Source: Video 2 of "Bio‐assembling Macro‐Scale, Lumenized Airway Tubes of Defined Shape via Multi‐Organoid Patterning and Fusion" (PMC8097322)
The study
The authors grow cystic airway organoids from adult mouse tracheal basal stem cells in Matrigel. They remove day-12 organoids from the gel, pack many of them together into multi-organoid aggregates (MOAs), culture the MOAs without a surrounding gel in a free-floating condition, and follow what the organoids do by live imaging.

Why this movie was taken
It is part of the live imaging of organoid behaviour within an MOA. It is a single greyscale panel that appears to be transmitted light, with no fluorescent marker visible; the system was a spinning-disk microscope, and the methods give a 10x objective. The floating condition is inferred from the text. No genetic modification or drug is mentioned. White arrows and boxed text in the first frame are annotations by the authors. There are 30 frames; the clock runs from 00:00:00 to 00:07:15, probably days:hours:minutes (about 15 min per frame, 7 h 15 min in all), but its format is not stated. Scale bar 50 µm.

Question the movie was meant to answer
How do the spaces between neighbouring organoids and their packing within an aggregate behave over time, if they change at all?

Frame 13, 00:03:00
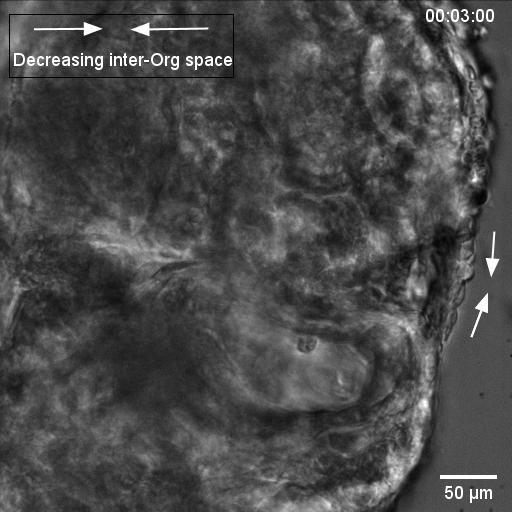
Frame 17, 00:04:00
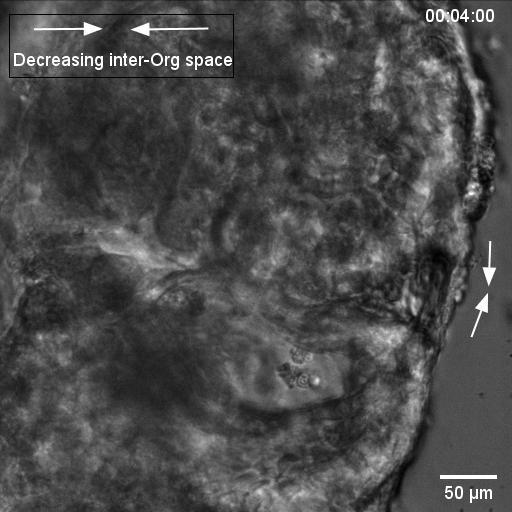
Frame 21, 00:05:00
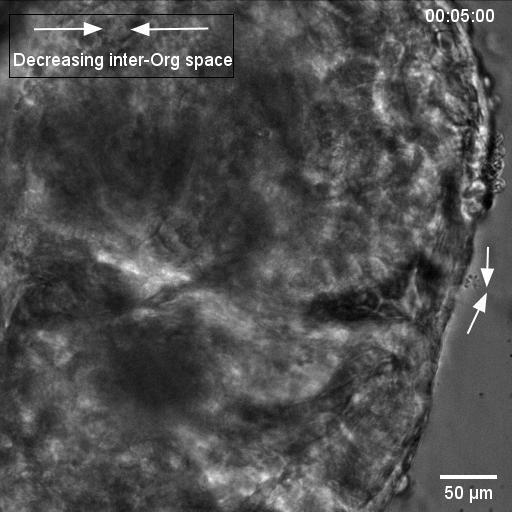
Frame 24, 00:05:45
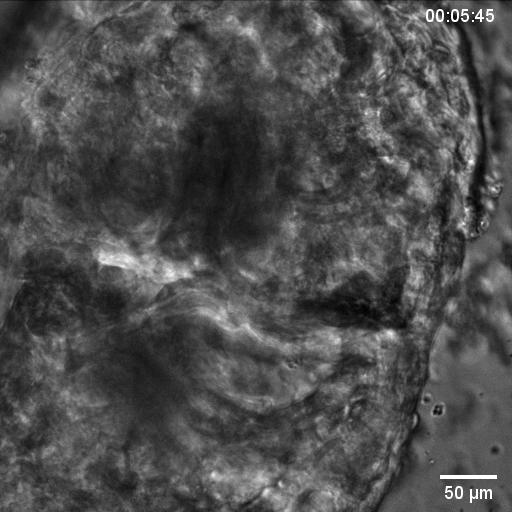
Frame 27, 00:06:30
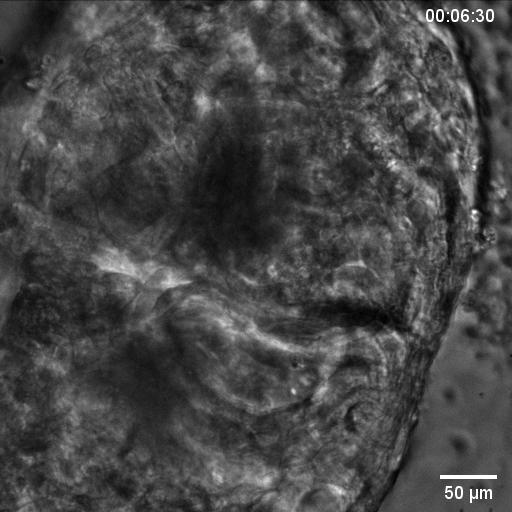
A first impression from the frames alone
The surface layer slides over the lobe's interior, so rigid rolling is not enough. Seen: the rounded-cell cluster moves along the margin toward the junction and ends where the bridging sheet begins. Read from the contact sheets, its leading edge advances very roughly 50 µm between 00:02:30 and about 00:06:00. The pale curved wall a short distance inside the lobe shifts only about 15-20 µm the same way and is still recognisable at 00:06:00. Inference: an outer layer shears over a slower interior, like an enveloping sheet or a contractile surface drawing cells toward the junction. The notes kept rolling as a general alternative, and this comparison weakens rigid rolling in the image plane. Rolling about an axis in the image plane, or the two features lying at different depths, remains possible.

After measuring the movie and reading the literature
Organoid rim briefly outpaces the tissue beneath
While two clumped mouse airway organoids pack together in one movie, the outer rim of one lobe creeps about 6 µm farther toward the junction than rigid motion of its interior predicts, for about 1.5 hours, but the interior itself deforms by nearly as much, so a separate sliding surface layer is not shown.

Two things the claim needs cannot be had here: the depth of the tracked features and the identity of the cells. A third test, whether the rim differs from the interior more than interior parts differ from each other, was run and came out only partly in favour.

Two airway organoids press together and the gap between them closes. The first reader saw rounded surface cells travel toward the junction while a pale wall inside barely moved, and inferred an outer layer sliding over a slower interior.

The surface motion is real: about 40 µm between frames 11 and 25. The contrast is overstated. The wall moves 18-24 µm, its lower end about 30 µm in one track, and it may not be the same structure throughout. The lobe's lower flank moves as far as the cluster.

I subtracted the best in-plane rigid motion of the interior. In frames 2-9 the rim lags in 5 of 7 tracks. In frames 11-17 all 19 of 19 rim tracks lead, by a median 5.8 µm, across five separate rows. In frames 17-23 only 7 of 16 lead beyond interior scatter. Over frames 11-23, 15 of 15 lead, by a median 9.8 µm. Overlapping tracks are not independent, and all come from one lobe.

Interior strips left out of the fit misfit by up to 3.7 µm in frames 11-17 but by up to 9 µm in frames 11-23. The interior therefore deforms too, and only the 1.5 hours from frame 11 to 17 single out the rim. The lead also builds up gradually outward. A synthetic shift was recovered without bias, so the tracker is not the cause.

The simplest reading is uneven deformation of a compacting lobe, not a layer slipping over a core. Out-of-plane rolling, or features at different depths, remains open. Some rounded cells lie outside a smooth tissue edge in late frames, so they are an imperfect marker of the epithelium.

Related biology is in the source paper: envelopes extend over neighbours (Video S1), leading edges in floating culture centre near 11 µm/h (Fig. S3e), about this cluster's speed, and the model assumes plastic flow of the outer shell. Similar speed is not proof of the same mechanism. In the text and figures examined, surface and interior are not compared during compaction. Rotating, fusing gut organoids (PMC6514079) and a zebrafish enveloping layer outrunning deep cells (PMC3008747) are nearby precedents.

Verdict: seen, a brief rim lead in one lobe; untested, slip and its cause. Labelled cells in z-stacks would decide.

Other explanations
1. A distinct outer layer shearing over the interior, as the reader proposed (about 20%). For: 19 of 19 and 15 of 15 rim tracks lead in frames 11-17 and 11-23; speed ~11 µm/h resembles the leading-edge speeds of Fig. S3e; envelopes slide past organoids in S1. Against: lags in 5 of 7 tracks in frames 2-9, 7 of 16 only in 17-23, interior misfit nearly as large in 11-23, no clean step.
2. Rolling about an in-plane axis, or rim and interior seen at different depths (about 25%). For: single plane, refocus changes, wall changing appearance. Against: no positive evidence; in-plane rotation was removed, but out-of-plane rotation cannot be.
3. Loose shed cells moving over a stationary surface (about 5%). For: late grains lie outside a smooth edge. One outer clump appears to move ~68 µm in frames 11-22, possibly a feature switch. Against: the smoother upper margin itself moves 31 µm, frames 11-25.
4. Stage drift or tracker bias: unlikely; drift is common to rim and interior and the synthetic control was unbiased.
Strictly rigid in-plane rolling does not describe the lobe, but interior misfit shows that as much as the rim does.

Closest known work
Nearest: PMC8097322 (source, passages opened): same system; envelope sheet advances over a neighbour at similar speed and outer-shell flow is assumed. Left as new: only a weak measurement of rim against interior during compaction in one lobe.
PMC6514079 (passages opened): chicken intestinal organoids rotate, migrate at 10-20 µm/h and fuse in Matrigel; ROCK inhibition prevents fusion. Same: whole-organoid motion. Differs: no differential surface layer in passages read.
PMC7387529 (passages opened): spheroid fusion depends on surface-layer structure. Differs: no sliding layer in passages read.
PMC3008747 (passages opened): zebrafish enveloping layer gets 2-3 cell rows ahead of deep cells on cofilin knockdown. Same: surface outruns interior. Differs: embryo, perturbed adhesion; controls move together.

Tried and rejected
Per-step NCC grids gave a rim excess of 1.0±0.28 µm/step in frames 11-30, and -1.88±1.27 in 2-9, but are focus-noisy; replaced by closed multi-lag chains (a check returned no output). Automatic edge detection was caught by arrows and debris. Lower-lobe margin control gave incoherent or missing tracks: uninformative. The outer-clump track (68 µm) is not relied on. My first preference for outer-layer flow was lowered after held-out interior strips showed misfits of similar size. Searches for surface slip in aggregates found nothing direct; weak evidence, titles and abstracts only.

